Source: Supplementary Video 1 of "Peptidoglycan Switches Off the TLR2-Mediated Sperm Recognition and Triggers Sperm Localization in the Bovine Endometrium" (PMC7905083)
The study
The authors expose cultured bovine endometrial epithelial cells, and intact pieces of endometrium (explants) from pre-ovulatory cow uteri, to bull sperm with or without bacterial cell-wall molecules such as peptidoglycan (PGN), and test immune responses and sperm behaviour.

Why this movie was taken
It appears to be the sperm-only control (no PGN; inferred from the text) for companion movies of treated explants. Thawed, washed sperm from fertile Holstein bulls were stained with the mitochondrial dye JC-1, which lights up their midpieces, and 5 million were added to a live explant. The explant has uterine glands and a surface epithelium, neither of them labelled. Single red-channel view (BZ-X RED filter), epifluorescence microscope with a heated stage; focus was adjusted during recording. Videos were taken about 5 min and again about 30 min after adding sperm; which one this file shows is not stated. Frame interval and scale are not given, and no clock or scale bar is visible in the first and last frames.

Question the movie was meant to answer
Where are the labelled sperm on the explant, and how do they move?

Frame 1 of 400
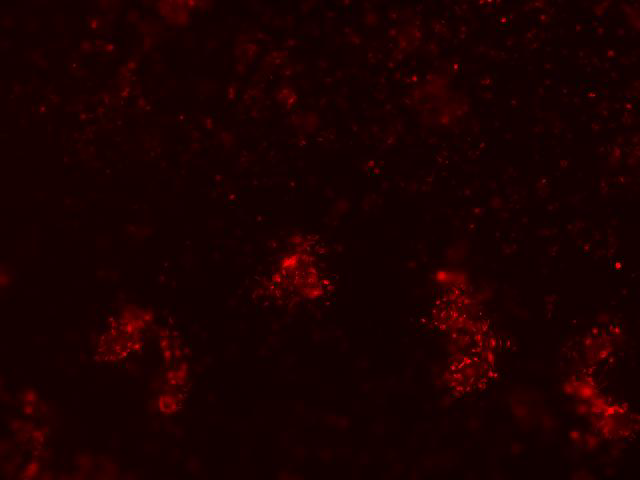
The system is bull sperm meeting living endometrium, a surface epithelium punctuated by openings into tubular glands. Each sperm is seen only by its midpiece, where tightly wrapped mitochondria surround the base of the flagellum. JC-1 concentrates in energised mitochondria and forms aggregates that emit in this channel, so the signal favours sperm with high membrane potential; depolarised sperm, heads, tails and the tissue itself go largely unseen. In earlier bovine work, sperm swam into uterine glands and triggered a mild, TLR2-linked inflammatory response thought to help clear excess sperm. Peptidoglycan also acts through TLR2, so this presumed sperm-only control shows how sperm distribute and move without it.

Sperm are already unevenly distributed. Several dense, rounded or curved groups hold many midpieces packed together, separated by nearly empty tissue, while other sperm lie singly across another part of the explant. The groups are probably sperm gathered in gland openings or just inside them, with the hazier signal coming from sperm above or below focus. Trapping in mucus or surface folds, or sperm sticking to one another, could look similar because the glands are unlabelled. A single frame cannot show whether these sperm are swimming, beating in place or immobile.

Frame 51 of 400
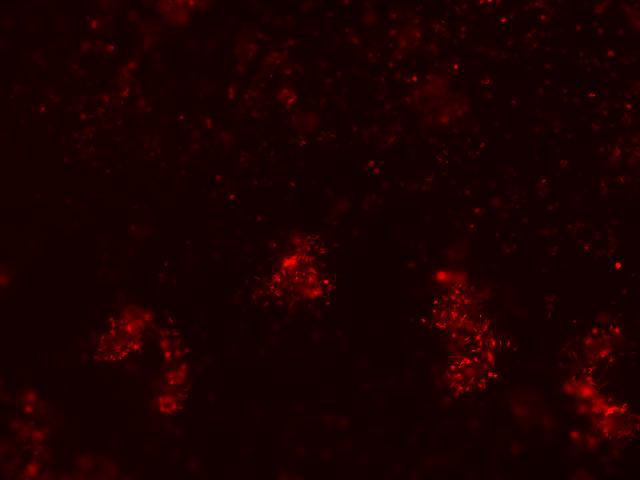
Most sperm hold their places, but a few are swimming. The clearest starts at the margin of the compact, roughly triangular group and moves steadily away over bare epithelium, covering about five midpiece widths by frame 51. Fainter midpieces move on smooth paths elsewhere, in different directions. Flow or a sliding explant would carry them together, so they are probably propelling themselves. They look hazier than the sharpest stationary midpieces, so they probably swim slightly out of focus.

The dense groups keep their outlines, and most scattered sperm stay put, including a small tight cluster at the edge of the scattered region. These are probably attached or immotile. Inside the groups the fine pattern of midpieces shifts between frames while the whole stays fixed. Held sperm with beating flagella could do this, but so could compression. The departing sperm was already outside the group at frame 1, so it may have left the group or only passed it. Confinement therefore describes most sperm, not all.

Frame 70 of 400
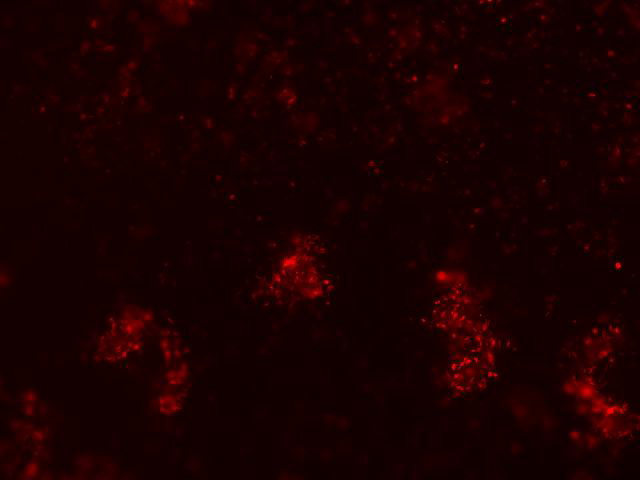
The two behaviours continue side by side. The sperm that began beside the compact group swims on across bare epithelium, advancing about two more midpiece widths, and a few fainter midpieces travel through the scattered region. Every dense group keeps its outline, and nearly all isolated midpieces hold their positions, so the swimmers are a small minority of the labelled sperm. Overall sharpness does not change, so these movements are not a change of focus.

Inside the large elongated group, individual midpieces brighten, fade or shift without net direction. Tethered sperm with beating flagella might look like this as their midpieces rock or tilt, but the pattern changes as much between neighbouring frames as over long stretches, so no continuous movement can be followed. JC-1 signal shows no clear loss in the groups. Retention, probably in glands or folds, fits the groups, while the epithelium between them remains open to swimming sperm.

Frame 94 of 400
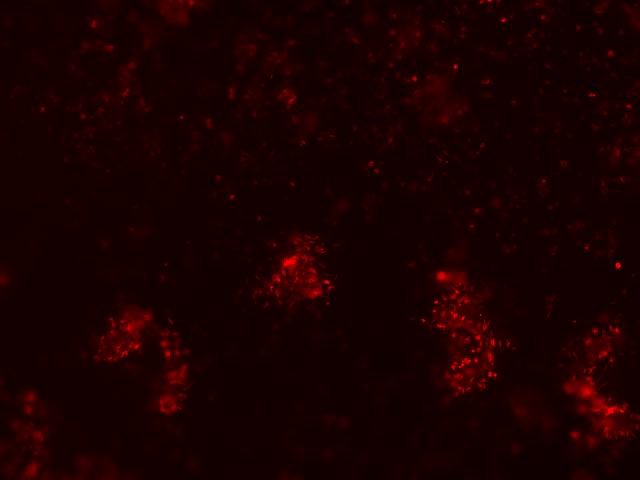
A few sperm keep swimming while the population around them stays still. The one from the compact group's margin continues on nearly the same heading, and another crosses the scattered region. A fainter midpiece moves slowly towards the curved group. Each advances by its own midpiece width about every ten frames. In other work, bull sperm progressed at roughly 55 micrometres per second close to a surface and 95 in bulk fluid (PMC4667638), but with no frame interval or scale these steps cannot be turned into speeds.

The dense groups keep their outlines and JC-1 brightness, and most isolated midpieces stay in place. Since swimmers are visible when present, this stillness is informative: most labelled sperm in this plane are probably held by glands, folds, mucus or the surface, or are immotile. The slight changes inside the elongated group still cannot separate tethered, beating sperm from immotile ones. Sperm deeper in glands would be out of focus.

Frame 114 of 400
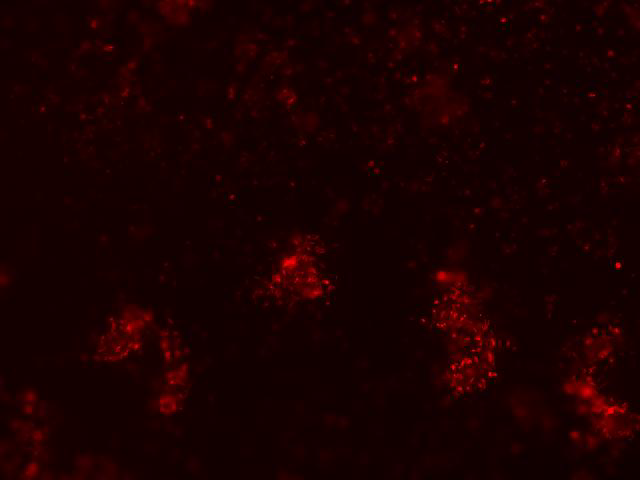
The dense groups and most isolated sperm remain fixed, and the same few swimmers travel on. The sperm moving away from the compact group keeps crossing bare epithelium towards the scattered sperm. A second, hazier midpiece appears over the tissue above the elongated group and begins moving past it. JC-1 signal is broadly steady, so there is no sign of a wave of mitochondrial depolarisation among the crowded sperm.

Midpieces within the elongated group vary more than equally bright lone sperm, which would fit sperm beating while held in a gland or fold. Midpieces in the other dense groups vary about as little as lone ones, so crowding alone does not explain the difference. The elongated group is also the most finely detailed, and compression distorts such areas most: the evenly spaced row of spots at its edge looks like an artefact and should not be counted as sperm. Beating is therefore not established.

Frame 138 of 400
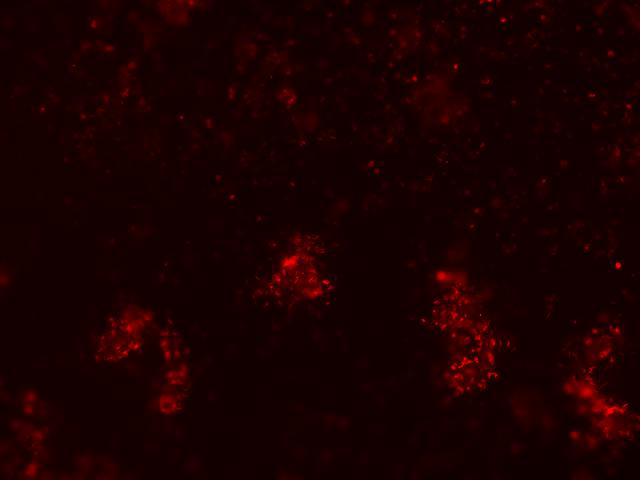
The dense groups hold their places with broadly steady JC-1 signal, while a few sperm still move between them. The sperm from the compact group's margin nears the scattered region, and a faint, hazy midpiece comes close to the upper edge of the curved group, though its overlap with the group's glow hides whether it enters.

The directions add one point. Loose cells should drift together if fluid were moving over the epithelium, whether driven by convection on the heated stage or by the cilia that some endometrial cells carry. The stationary sperm show no shared drift, and the moving ones head different ways, so the fluid is probably nearly still and the movers swim under their own power. The stationary sperm are probably attached, settled or held in mucus. The groups also keep their spacing, so the explant itself is not visibly contracting or sliding. Any recruitment to the groups is a matter of single sperm, far too few to have built them in this stretch.

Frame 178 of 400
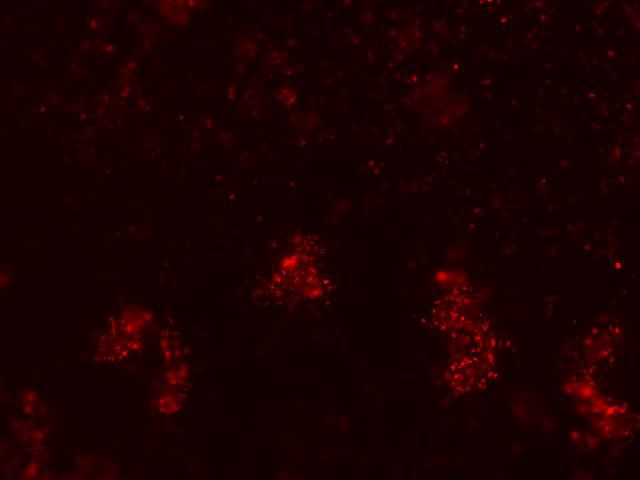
A new, brighter sperm now swims in beside the groups at the edge of the field and passes a stationary sperm on its way towards the scattered region, advancing about one midpiece width every five frames. That makes it the fastest clear swimmer so far, and the contrast with the fixed sperm it passes shows that the surface does not stop every sperm. Another, hazier midpiece appears below the elongated group and moves towards it. The sperm from the compact group's margin slows and fades as it reaches the scattered region, probably because it leaves focus.

The dense groups keep their outlines and spacing. Their persistence says little about the tissue's immune response: in cultured bovine endometrial cells, sperm-induced TLR signalling was seen within an hour and gene expression peaked at about three (PMC6469758), and the epithelium carries no label here. An explant also cannot recruit fresh neutrophils from blood. Retention by glands, folds or mucus remains the simpler reading.

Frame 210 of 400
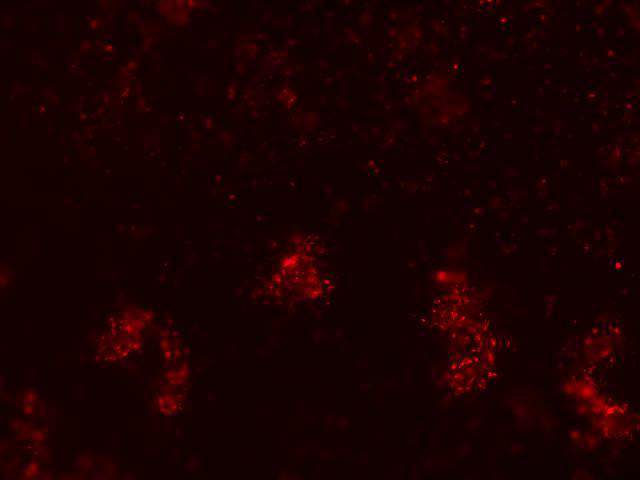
Swimming sperm continue to cross an otherwise fixed population. The fast one beside the groups keeps a nearly straight course, while the hazy one below the elongated group advances slowly. The dense groups keep their outlines and JC-1 brightness, and nearly all lone midpieces stay in place. In the small cluster, one midpiece looks fainter in single frames and normal a frame or two away, which is compression flicker, not a sperm leaving or depolarising.

The swimmers show that at least some thawed, labelled sperm in this preparation are motile. Lasting JC-1 signal in the stationary ones does not show that they could swim too. In other work, bull sperm draw ATP from glycolysis along the flagellum as well as from midpiece mitochondria, and freezing and thawing can damage membranes and the flagellum's motor machinery to different degrees. The held sperm could be capable swimmers retained by glands, folds or mucus, or labelled cells that no longer swim.

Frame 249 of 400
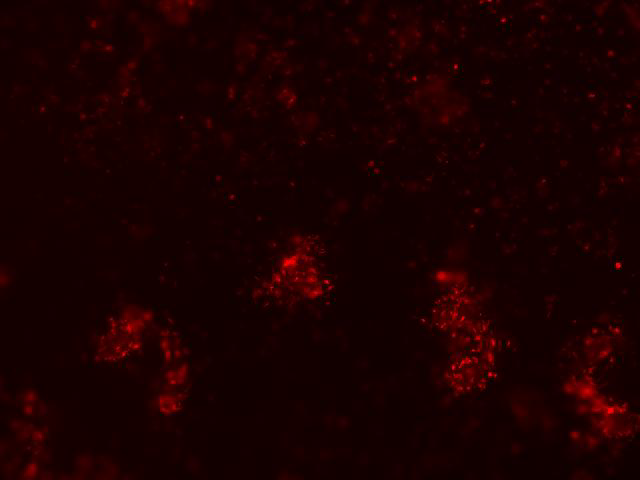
Several sperm are now swimming at once. One enters at the field edge and crosses open tissue beside the scattered sperm. Two move through the scattered region on separate headings, the fast one from beside the groups keeps its course, and the hazy one below the elongated group moves nearer to it. Their paths are smooth and persistent but share no direction, as expected of independent swimmers and not of cells carried by flow.

The dense groups stay fixed all the while, and this bears on whether their sperm are simply stuck to one another. In other work, free clumps of motile, agglutinated sperm tend to writhe, turn or drift as their flagella push unevenly. Neither the elongated nor the curved group does so, and their internal midpiece pattern only fluctuates, so they are probably anchored by gland walls, folds or mucus. Settled clumps of immotile sperm would also lie still, so this weakens only the idea of free, actively beating clumps.

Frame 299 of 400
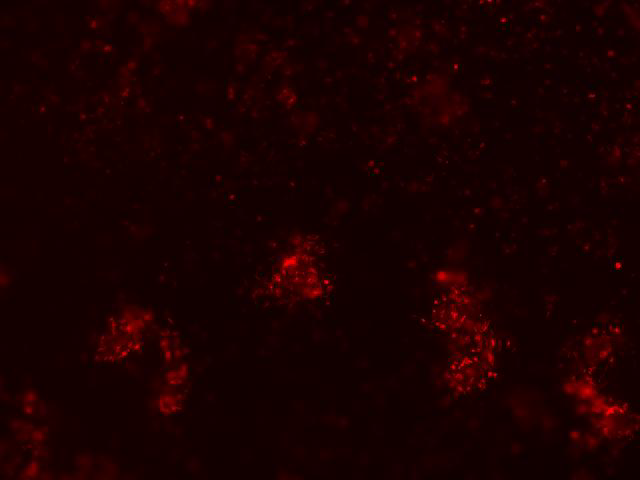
Individual sperm keep swimming past fixed groups. The fast one from beside the groups enters the scattered region, and another crosses the open tissue at that region's other side. The hazy sperm below the elongated group closes to within about four midpiece widths of its lower edge. A different hazy midpiece passes beyond the elongated group over nearly bare epithelium without joining it, so not every sperm that comes near a group is held by it. The groups keep their outlines, and beating within them remains unproven.

The groups' broadly steady JC-1 signal says that midpieces loaded with dye have kept it, without showing that they are making ATP now. JC-1 potential is normally judged by comparing aggregate with monomer emission (PMC6073605), and only one channel is recorded here. JC-1 also shows no obvious bleaching, which would fit a short recording or gentle illumination.

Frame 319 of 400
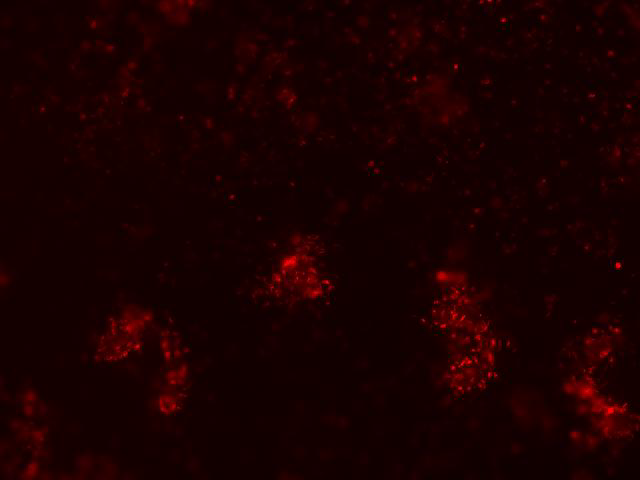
The hazy sperm below the elongated group continues its slow approach and is now only a few midpiece widths from the lower edge, while the swimmers in and beside the scattered region travel on. The dense groups keep their outlines, nearly all lone midpieces stay put, and JC-1 signal is broadly steady. Midpiece detail in the elongated group changes as much between neighbouring frames as over longer spans, so beating remains unproven.

A stable group can hide some turnover, with arriving sperm balancing departing ones. This approach shows how a group might gain a sperm across the surface. Such traffic is sparse, however: only occasional midpieces move near the groups, each of which holds dozens. Most of the same sperm are therefore probably being retained over this short stretch. If the groups sit in gland openings, sperm could also move up or down the gland along the line of view, and packed midpieces are too hard to follow one by one to exclude that.

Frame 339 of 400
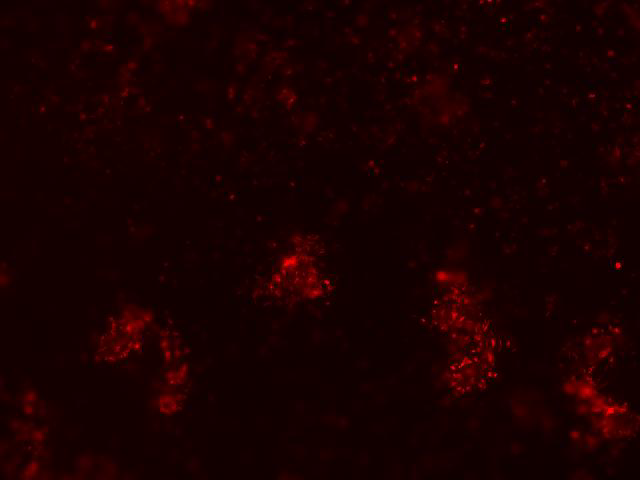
The hazy sperm reaches the lower margin of the elongated group, and a brief extra glow appears there without any change in the group's outline. It may be entering a gland or fold, or swimming over or under the group, since its blur places it outside the plane of the sharp midpieces. Another swimmer reaches a patch of stationary sperm in the scattered region. The small cluster at that region's edge again shows frame-to-frame flicker in one midpiece, not a loss of JC-1.

The fixed pattern offers a weak clue to how the groups formed. The epithelium around them is nearly bare while another region holds many scattered midpieces, which simple settling on flat tissue would not produce. In other work, swimming bull sperm follow walls and concentrate in corners (PMC4876399), so motile sperm could have collected in gland openings or folds. Uneven delivery, fluid sweeping sperm into hollows, or tilted tissue could give the same pattern. One arrival does not show which.

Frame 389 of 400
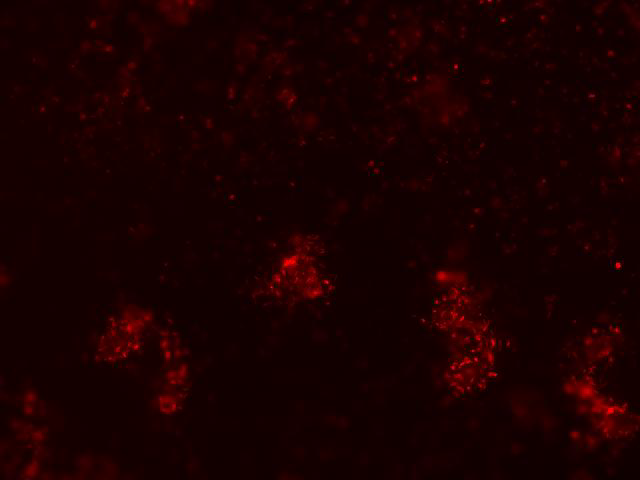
The sperm that approached the elongated group is lost at its lower edge by about frame 355, and the tissue below darkens to its earlier level. It has probably joined the group or gone beneath or over it, but it cannot be told apart from the packed midpieces, so this is an arrival, not proof of gland entry. In the scattered region, three swimmers from different sides draw close to the same spot, two of them slowing as they get there. They may be meeting an obstacle or attaching, or may be crossing at different depths.

The dense groups themselves stay fixed, and most lone midpieces do not move. Bull flagella cross the swimming path about 18 times per second (PMC4667638), so tethered, beating sperm could produce rapid, directionless fluctuation that ordinary video would undersample. Beating in the elongated group therefore remains possible but unproven, since compression can look the same.

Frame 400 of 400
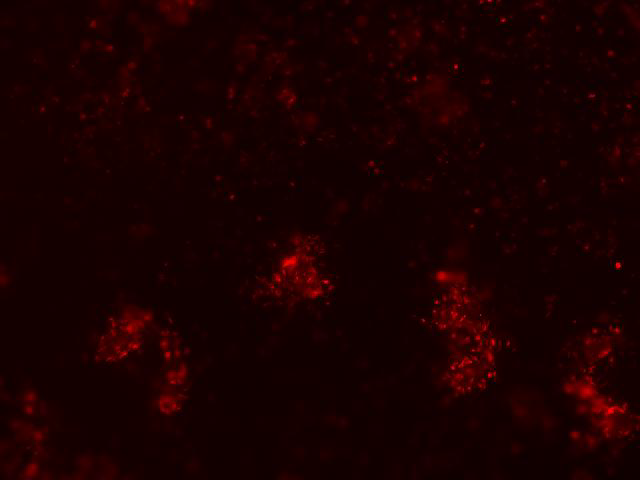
The movie ends with fixed groups and a few sperm still on the move. In the scattered region, the fast swimmer comes within a few midpiece widths of another that has almost stopped, without visibly joining it. Another still moves slowly across open tissue. The dense groups keep their outlines and spacing, most lone midpieces stay put, and JC-1 signal shows no sustained change.

Midpieces in the elongated group again alter their fine pattern from moment to moment without the group advancing or spreading. This is clearest where midpieces are sharply focused, while hazier parts look steadier. That need not mean that the hazy sperm are less motile: if they lie deeper in a gland or fold, blur would average away any rocking. Retention, probably in gland openings or folds, is still the best reading for the groups. Whether those sperm beat would need faster, less compressed imaging, and where they sit would need a marker for the gland epithelium.

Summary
Bull sperm meet a live endometrial explant whose surface epithelium opens into glands. Only midpieces loaded with JC-1 are seen, so heads, tails, unlabelled sperm and the tissue are invisible. No clock or frame interval is given, so times are frame numbers.

At frame 1 the sperm were already uneven: several dense groups lay amid nearly bare epithelium, while many lone sperm were scattered elsewhere. From frame 1 to frame 400 the groups kept their outlines and spacing, and most lone sperm stayed put. A minority, at least a dozen, moved on smooth, independent paths, probably swimming slightly out of focus. One moved away from the compact group's margin (frames 1 to about 183), a fast one passed the groups into the scattered region (about 147 to 400), and one reached the elongated group's lower edge and was lost there (about 138 to 355). JC-1 signal was broadly steady, showing dye retention but not proving current mitochondrial activity. Midpieces in the elongated group fluctuated without net direction, which tethered beating or compression could produce. Glands, folds or mucus probably hold the groups; their formation was not seen, and immune responses were not measured.

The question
The movie answers where the labelled sperm are: mostly in fixed dense groups, with others scattered singly (frame 1, essentially unchanged at frames 94, 210, 319 and 400). The groups are probably in gland openings or folds, but without a gland marker this is inference.

Movement is of two kinds. Most sperm do not travel. A few swim across the tissue, the fastest covering about one midpiece width every five frames and others about one every six to fifteen. Their differing directions argue against flow. This fits earlier bovine explant work, in which a few sperm swam smoothly over the luminal epithelium and some entered glands (PMC10766357). One apparent arrival and one departure beside groups were seen, but neither proves gland entry or exit. Whether held sperm beat remains unresolved. In the companion peptidoglycan movie, crowded midpieces change pattern continuously from one frame to the next; in the CD44-blocked movie, many sperm cross the field. Apparent magnification differs and frame intervals are unknown, so sperm numbers and speeds cannot be compared directly.

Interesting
1. The curved group has a ring-like end, present throughout and only two to three midpiece widths across. Sperm might line a narrow lumen, but one or a few sperm out of focus could also form such a ring. Confidence in a lumen is low. Confocal stacks with an epithelial marker would test it.

2. Midpieces fluctuate more in the sharply focused elongated group than equally bright lone sperm or those in other groups. Held sperm there may keep beating. Confidence is low, since the changes show no continuity between frames and compression distorts fine detail most. Uncompressed high-speed imaging, with immobilised sperm as a control, would separate these.

3. Epithelium around the groups is nearly bare, while another region holds many scattered sperm, and only a few swimmers cross between them. Motile sperm may have gathered in hollows one at a time before the movie began. I am confident of the pattern but not of its cause; uneven delivery, flow or tilted tissue could explain it. Imaging from the moment of addition, comparing motile sperm, immotile sperm and inert beads, would distinguish swimming from settling.

